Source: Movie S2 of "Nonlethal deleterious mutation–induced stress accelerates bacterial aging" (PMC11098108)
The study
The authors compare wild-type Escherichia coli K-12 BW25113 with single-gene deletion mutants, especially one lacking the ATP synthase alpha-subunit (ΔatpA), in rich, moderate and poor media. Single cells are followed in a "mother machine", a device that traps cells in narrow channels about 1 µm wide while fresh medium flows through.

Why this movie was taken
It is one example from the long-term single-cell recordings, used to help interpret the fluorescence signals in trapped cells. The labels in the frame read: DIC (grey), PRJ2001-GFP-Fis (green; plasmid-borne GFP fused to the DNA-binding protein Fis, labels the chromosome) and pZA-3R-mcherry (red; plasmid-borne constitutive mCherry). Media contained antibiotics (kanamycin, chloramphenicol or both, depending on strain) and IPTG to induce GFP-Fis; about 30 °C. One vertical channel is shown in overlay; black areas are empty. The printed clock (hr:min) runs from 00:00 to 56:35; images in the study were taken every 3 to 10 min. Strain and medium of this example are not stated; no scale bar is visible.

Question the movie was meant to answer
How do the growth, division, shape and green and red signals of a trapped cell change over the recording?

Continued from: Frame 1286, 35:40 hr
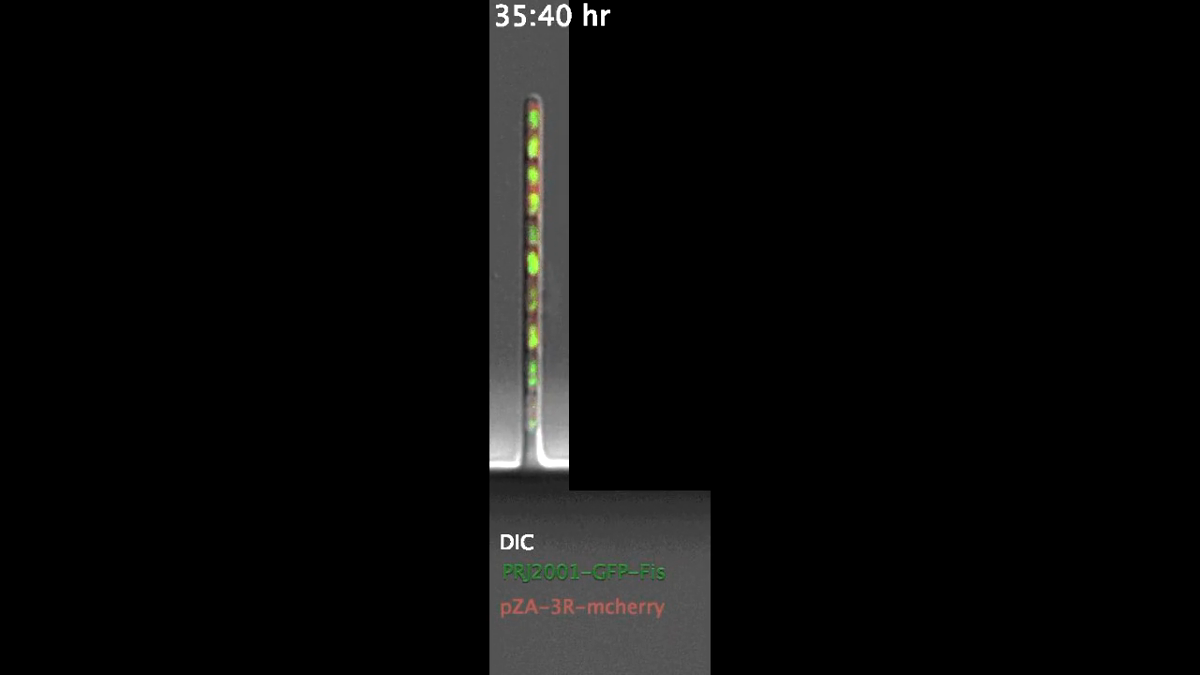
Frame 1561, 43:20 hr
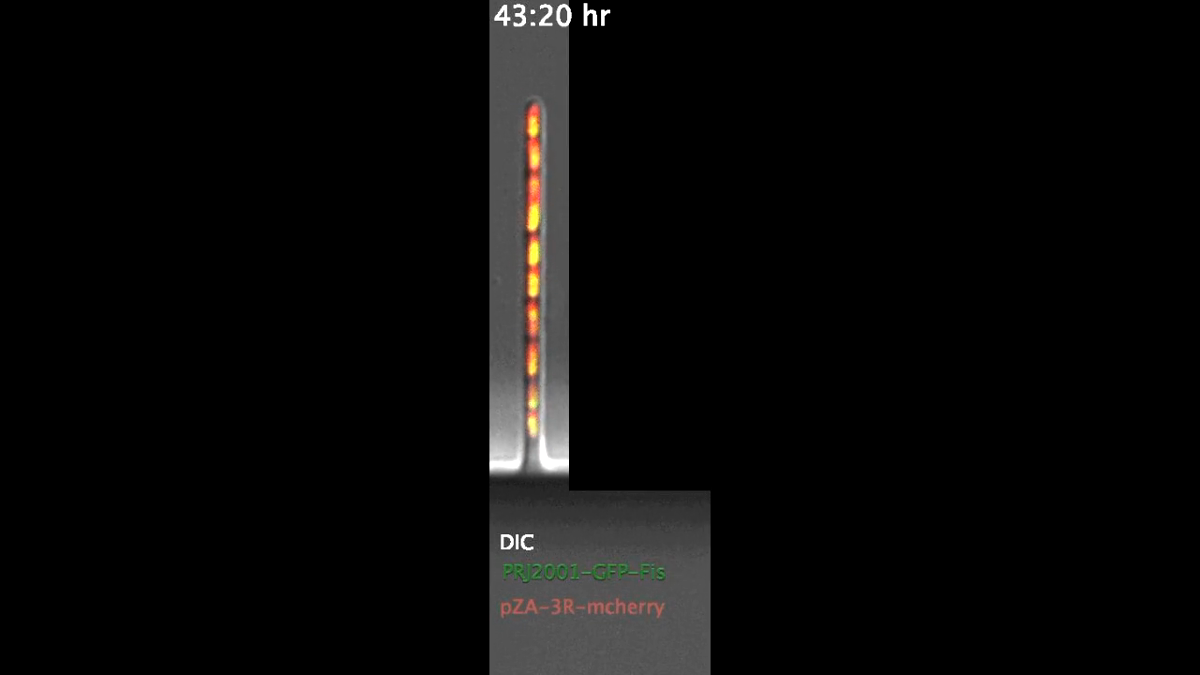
The innermost lineage passes through two rounds of mCherry recovery. From about 36:30 mCherry rises along the whole file and is high by 37:20. From 38:15 the innermost cells dim again, while a bright group ahead of them keeps its level, nears the mouth at 39:35 and is gone by 40:00. The innermost cell then brightens once more from about 39:05. By 40:45 a strongly expressing stretch occupies the closed end behind a sharp boundary, lengthens about 2.2-fold in 75 min, a doubling time near 65 min, and has filled the file by about 42:35. Growth thus spreads whatever state the innermost lineage holds.

The low-mCherry state was therefore reversible, so its plasmid was not lost; fluctuating copy number or expression, inherited by descendants, is the likely cause.

Nucleoid-shaped GFP-Fis is nearly absent from the mCherry-rich cells at 40:45, and ring-like outlines appear in many images from about 39 to 43 h. At 42:20 sharp, bright nucleoids appear in cells all along the file, although they are weak 5 min before and after. Poor focus therefore explains most of the loss, not low GFP-Fis or missing chromosomes. Cells remain short, without sustained filamentation.

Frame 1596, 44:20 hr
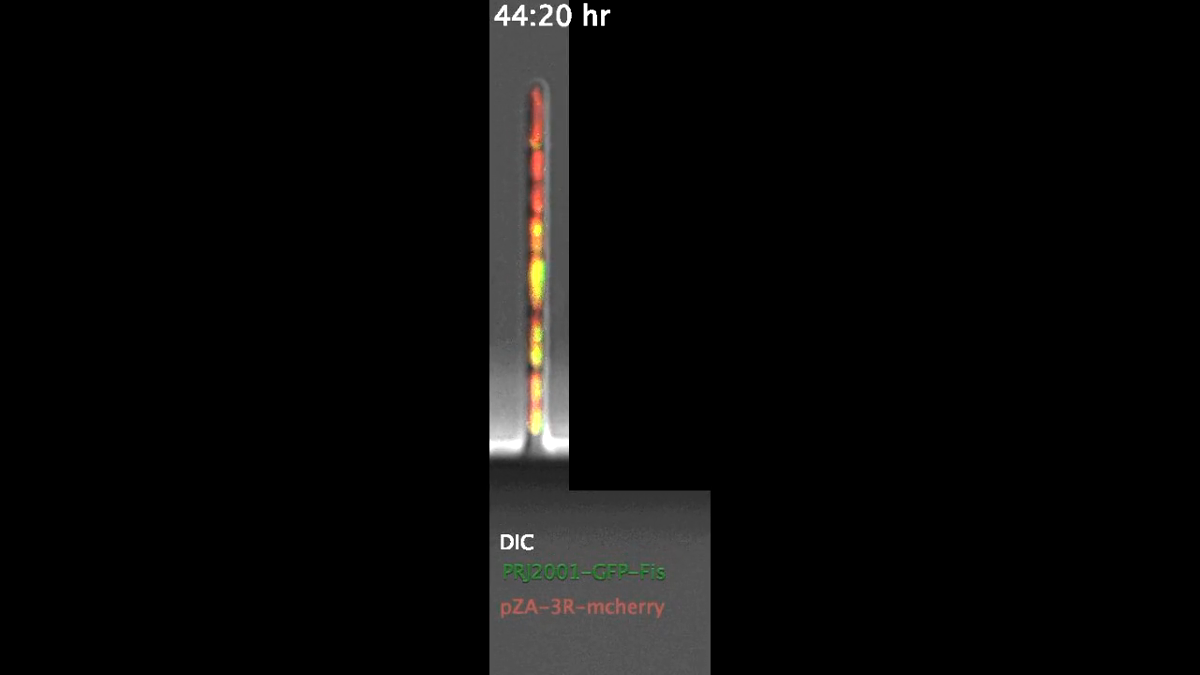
The innermost lineage keeps growing and pushing older descendants out of the mouth, at much the same pace as in the preceding hours. One cell with an unusually bright nucleoid serves as a marker: the stretch between it and the closed end lengthens steadily, about 1.8-fold in 60 min, implying a doubling time near 70 min. Its two-lobed parent unit separates during this push, and at least three units are lost at the mouth. The innermost cell lengthens about 1.7-fold without a clear new division.

mCherry remains high throughout, so the recovered expression state is being inherited. The brightest nucleoid stays bright while its neighbours flicker, so this cell probably holds more GFP-Fis, perhaps through unequal expression or plasmid content. Cells nearer the closed end now show little nucleoid-shaped GFP-Fis while mCherry persists. Because their signal also faded and partly returned within this hour, uneven focus is more likely than chromosome loss; lower GFP-Fis in these cells remains possible.

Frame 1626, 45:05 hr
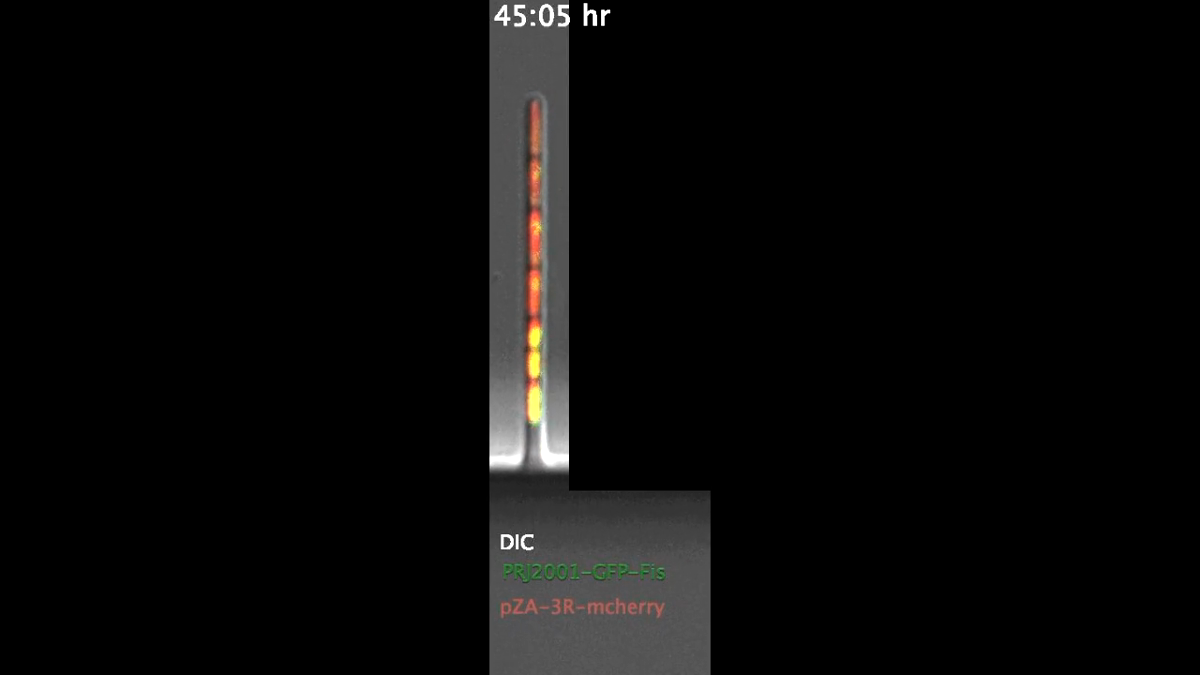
The innermost lineage divides and keeps pushing older relatives out of the mouth. The closed-end cell, long and undivided at 44:20, shows a waist by 44:35 and is two clearly separated cells by 45:05, both longer than at the waist stage. The GFP-Fis-rich marker cell resolves into two bright nucleoids by 44:40. Its outer half is lost between 45:00 and 45:05 while the inner half stays, so that cell had divided too. Two cells ahead of it were lost earlier, one visibly detaching at 44:40. The file from the closed end through the marker cell lengthens about 1.6-fold by 45:00, a doubling time near one hour.

Nucleoid-shaped GFP-Fis reappears in the inner cells at 44:40 and then fades again, which argues against chromosome loss. mCherry falls in the two new inner cells but not in the two next to them, perhaps the start of another inherited low-expression phase.

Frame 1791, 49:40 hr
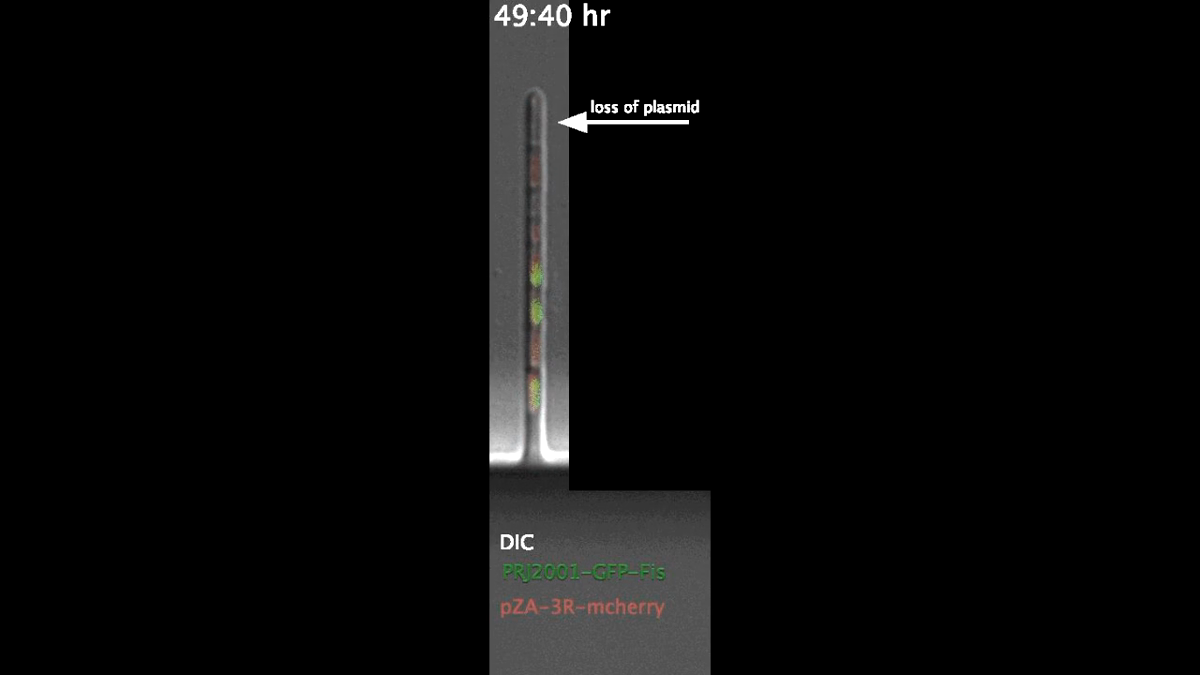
The innermost lineage stops showing both reporters, which the authors' arrow labels "loss of plasmid". mCherry falls steadily from about 45:10 and is low along the file by 48:15. The file doubles about every 50 to 55 min here, somewhat faster than before, so three hours of growth would dilute unreplenished mCherry about tenfold, supporting the inherited low-expression phase suggested at 45:05. A further drop of roughly fourfold or more in every cell between 49:25 and 49:35 is too fast for dilution, so detection also changed then.

GFP-Fis behaves differently: it is bright on nucleoids along the whole file at 48:35, then fades only in cells descended from the closed end, faint by 49:05 and almost undetectable from 49:15. Cells nearer the mouth stay bright in the same images, so focus or exposure cannot explain the inner loss, and the dark zone widens as those inner cells grow. Dilution alone would leave more than half after 40 min; weak signal may be cut off by the display, or GFP-Fis may be degraded.

Plasmid loss would explain this, but two plasmids would have to fail, and earlier lows reversed. Lost signal does not show lost chromosome or death; a truly plasmid-free cell should eventually slow under antibiotic and never recover its reporters.

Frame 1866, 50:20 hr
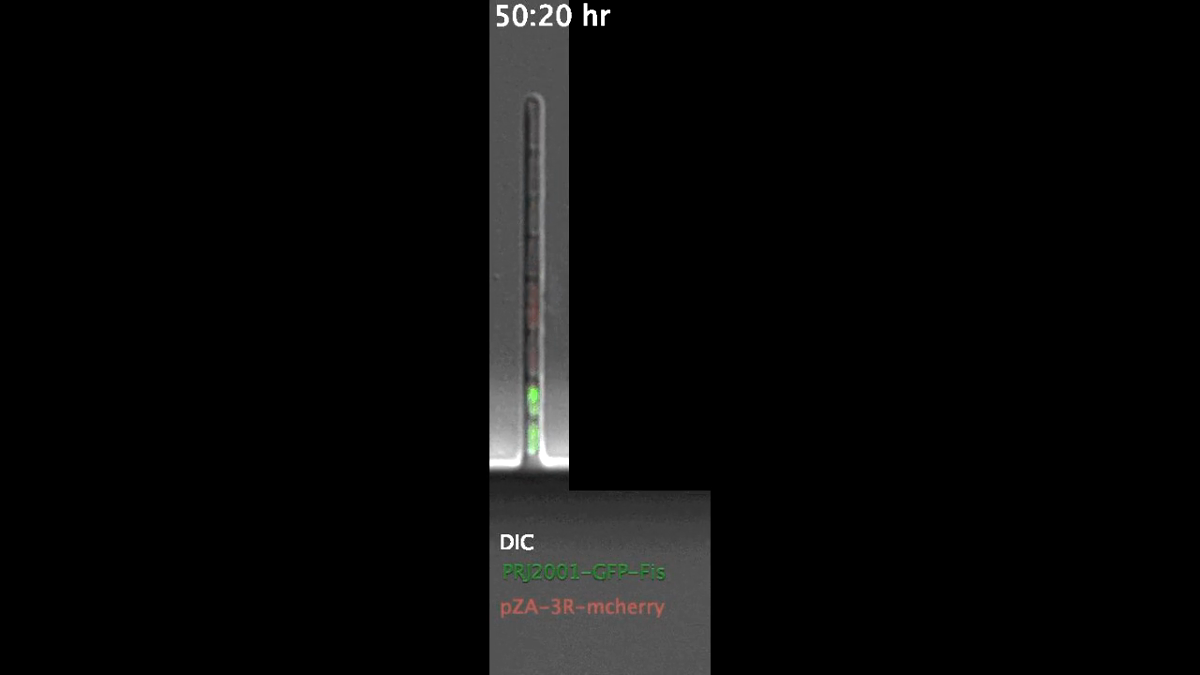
The unlabelled innermost cell keeps growing and divides, so losing reporter signal has not stopped it. It lengthens by about a third by 50:00, and by 50:10 a new boundary splits it into two daughters of similar size, both longer at 50:20. The stretch between the closed end and the GFP-Fis-bright cells extends roughly 1.7-fold in 40 min, a doubling time near 50 min. Those bright cells are pushed to the mouth, and several are washed out.

GFP-Fis is intense on nucleoids near the mouth yet absent from the inner cells in the same images, confirming a real difference between lineages. The middle cells keep faint mCherry without visible GFP-Fis, suggesting that the reporters were lost separately. Plasmid loss or silencing followed by dilution would fit. Growth under antibiotic does not exclude plasmid loss, because inherited resistance protein can protect descendants for several generations.

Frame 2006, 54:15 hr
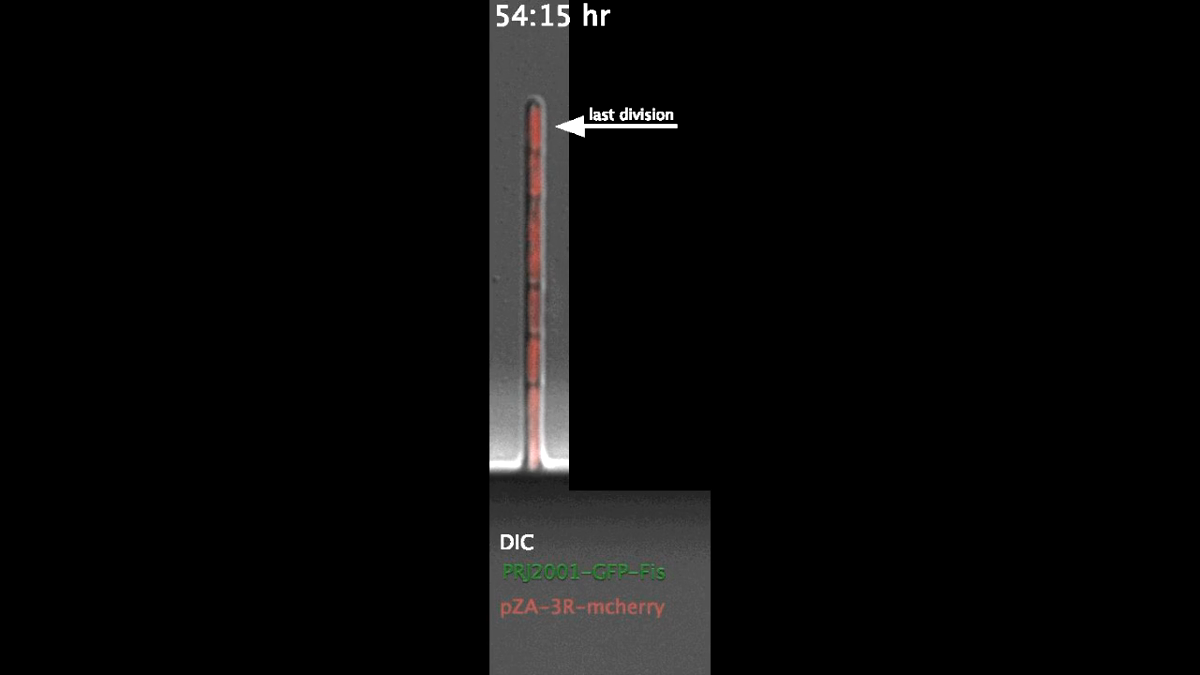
The innermost lineage runs through its fastest cycles and regains mCherry, but not GFP-Fis. The closed-end cell roughly doubles and divides again about every 40 min, with new boundaries at about 50:50, 51:30, 52:10, 52:50, 53:30 and 54:10, compared with doubling times of about 55 to 75 min for most of the recording. The final split is the one the authors mark as the "last division": it leaves two daughters of ordinary length at the closed end. Growth this quick shows no sign of antibiotic inhibition or gradual ageing. Relief from the cost of making GFP-Fis could contribute, but that is a guess.

mCherry is faint in the closed-end cell from 51:35 and strong in the inner four at 52:20, while cells nearer the mouth remain dimmer, a difference that argues against exposure alone. By 53:40 the whole file is strong, despite about three doublings since 51:35, so mCherry is being made anew and its plasmid was not lost. The earlier idea that both plasmids had failed therefore looks wrong.

The last GFP-Fis-bright cell is at the mouth at 50:30 and gone by 50:35, and no labelled nucleoids follow. This supports loss or silencing of the GFP-Fis plasmid, not loss of chromosomes.

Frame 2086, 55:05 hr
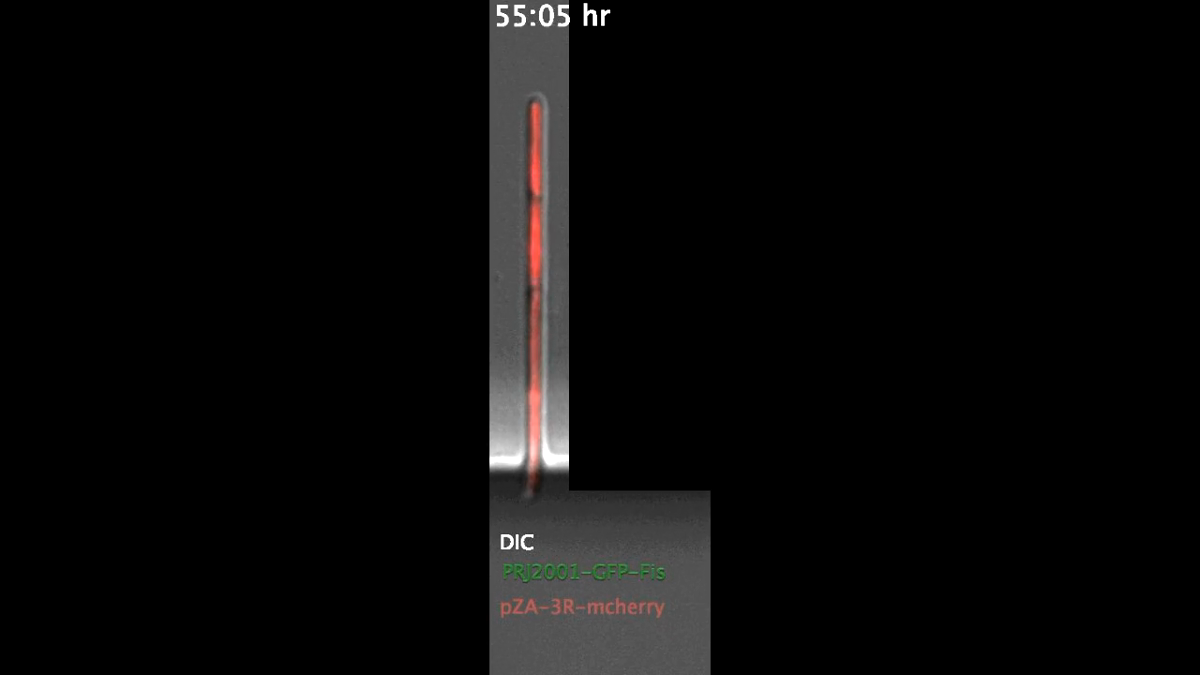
The innermost lineage is still growing fast, but division now fails. The closed-end cell lengthens about 2.2-fold in 50 min and its neighbour about 2-fold, a doubling time near 45 min, with no new boundary in either. In its previous cycles the closed-end cell divided after about 40 min at roughly twice its birth length, so it is now at or just past that point.

The next unit outward gives the clearer evidence. It was already near division length at 54:15, stretches a further 2.3-fold and by 55:05 projects through the mouth, apparently unbroken, after older relatives ahead of it are pushed out. Several cells are therefore starting to filament at once, for example through delayed septum assembly or a block such as SulA, which inhibits FtsZ during DNA damage. A shared onset in neighbouring relatives suggests an inherited or shared trigger. Septa hidden by poor contrast near the mouth remain possible.

mCherry rises most in the inner two cells, supporting renewed expression that outpaces dilution. Nucleoid-shaped GFP-Fis stays absent, so chromosome segregation cannot be checked.

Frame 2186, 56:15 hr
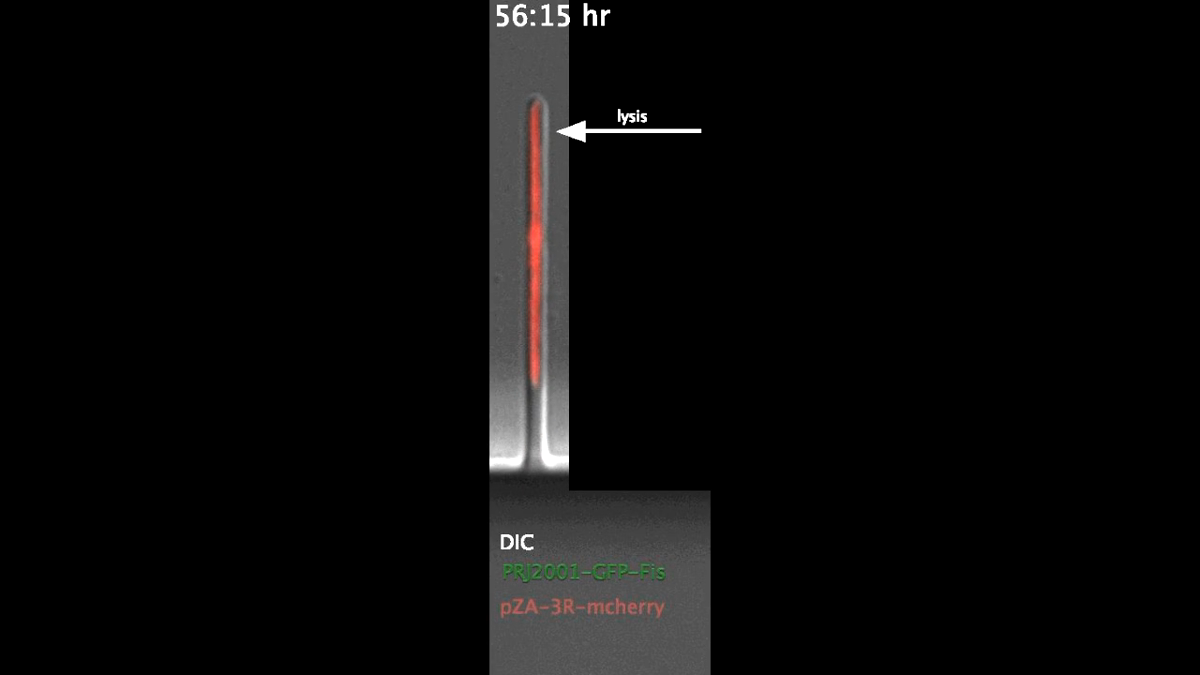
The innermost cell keeps elongating as a filament while its older relatives are lost at the mouth. The unit projecting from the mouth separates by 55:15 and is gone by 55:25. The next grows into a long filament that itself reaches through the mouth at 55:50 and is gone by 56:00. What remains is the closed-end cell, now about three times its 55:05 length and more than six times its length after the last division, a doubling time near 45 min. Biomass growth thus continues without separation, weakening growth arrest by antibiotic or ageing.

A brightness step, seen from about 55:25, persists near its middle and moves outward as both halves lengthen. By 56:05 to 56:15 it has become a local bright patch where the body also looks slightly wider, so the filament may be bulging at a stalled division site, or simply be brighter there. Free mCherry should even out within seconds in one cytoplasm, so a closed septum could separate two compartments. Division may therefore be incomplete rather than wholly blocked.

The authors mark "lysis" at the inner half, which is dimmer but still holds mCherry; rupture is not yet visible. Dilution or slow leakage could explain the dimming. Abrupt loss of mCherry would indicate envelope failure.

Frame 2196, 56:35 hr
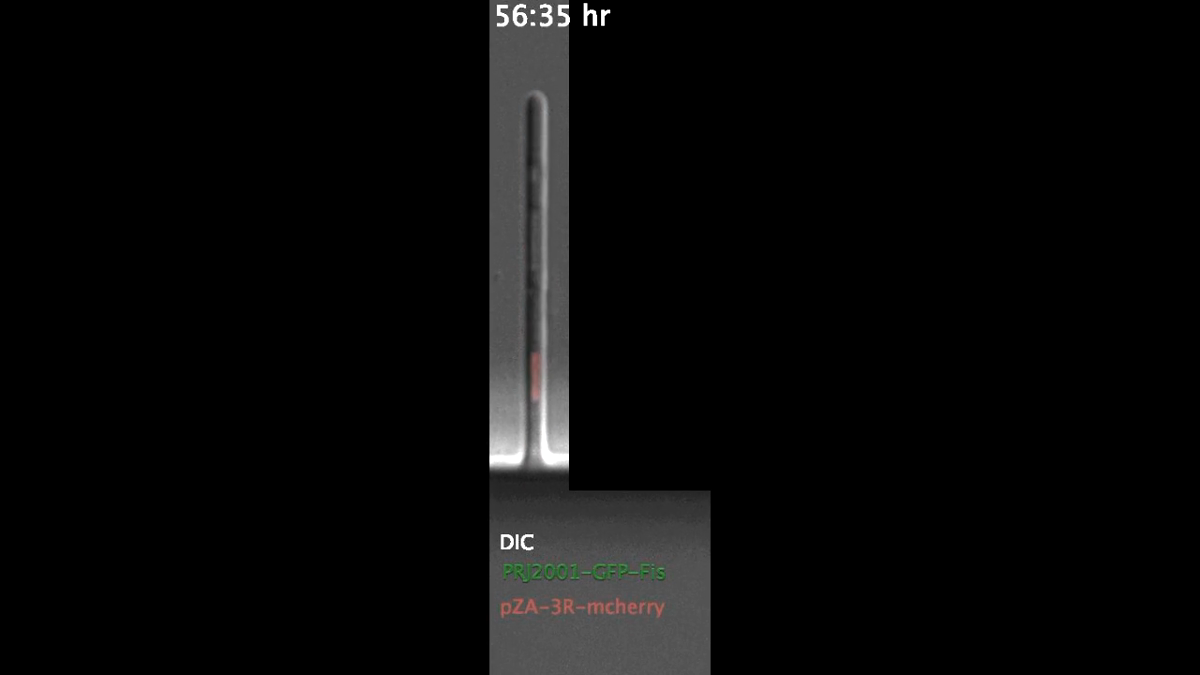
The innermost lineage dies by lysis. Between 56:15 and 56:25, mCherry disappears from most of the long innermost cell body, leaving static, uneven remnants that are probably envelope and debris. Dilution cannot remove a stable protein this fast, and a faint stretch near the outer end that keeps mCherry argues against a missed exposure. Sudden envelope rupture fits better.

Both sides of the earlier brightness step empty, so they were either connected or failed together. The surviving stretch, about the length of one ordinary cell, must have been sealed off, so the body was not one undivided filament; a slight mCherry dip near its outer end at 56:15 may mark that septum. It has dimmed to about a third and does not lengthen through 56:35, so it is probably damaged or dying, though 10 min is short.

The lineage elongated fast until shortly before rupture, unlike a gradual ageing decline. In the study's own wild-type recordings (Movie S1), death also comes in or just after a filamentous phase, and earlier filaments there divide and recover, so elongation alone is not fatal. The trigger is unknown: DNA damage, prophage lysis genes, wall failure at a stalled septum or antibiotic stress after GFP-Fis plasmid loss are guesses.

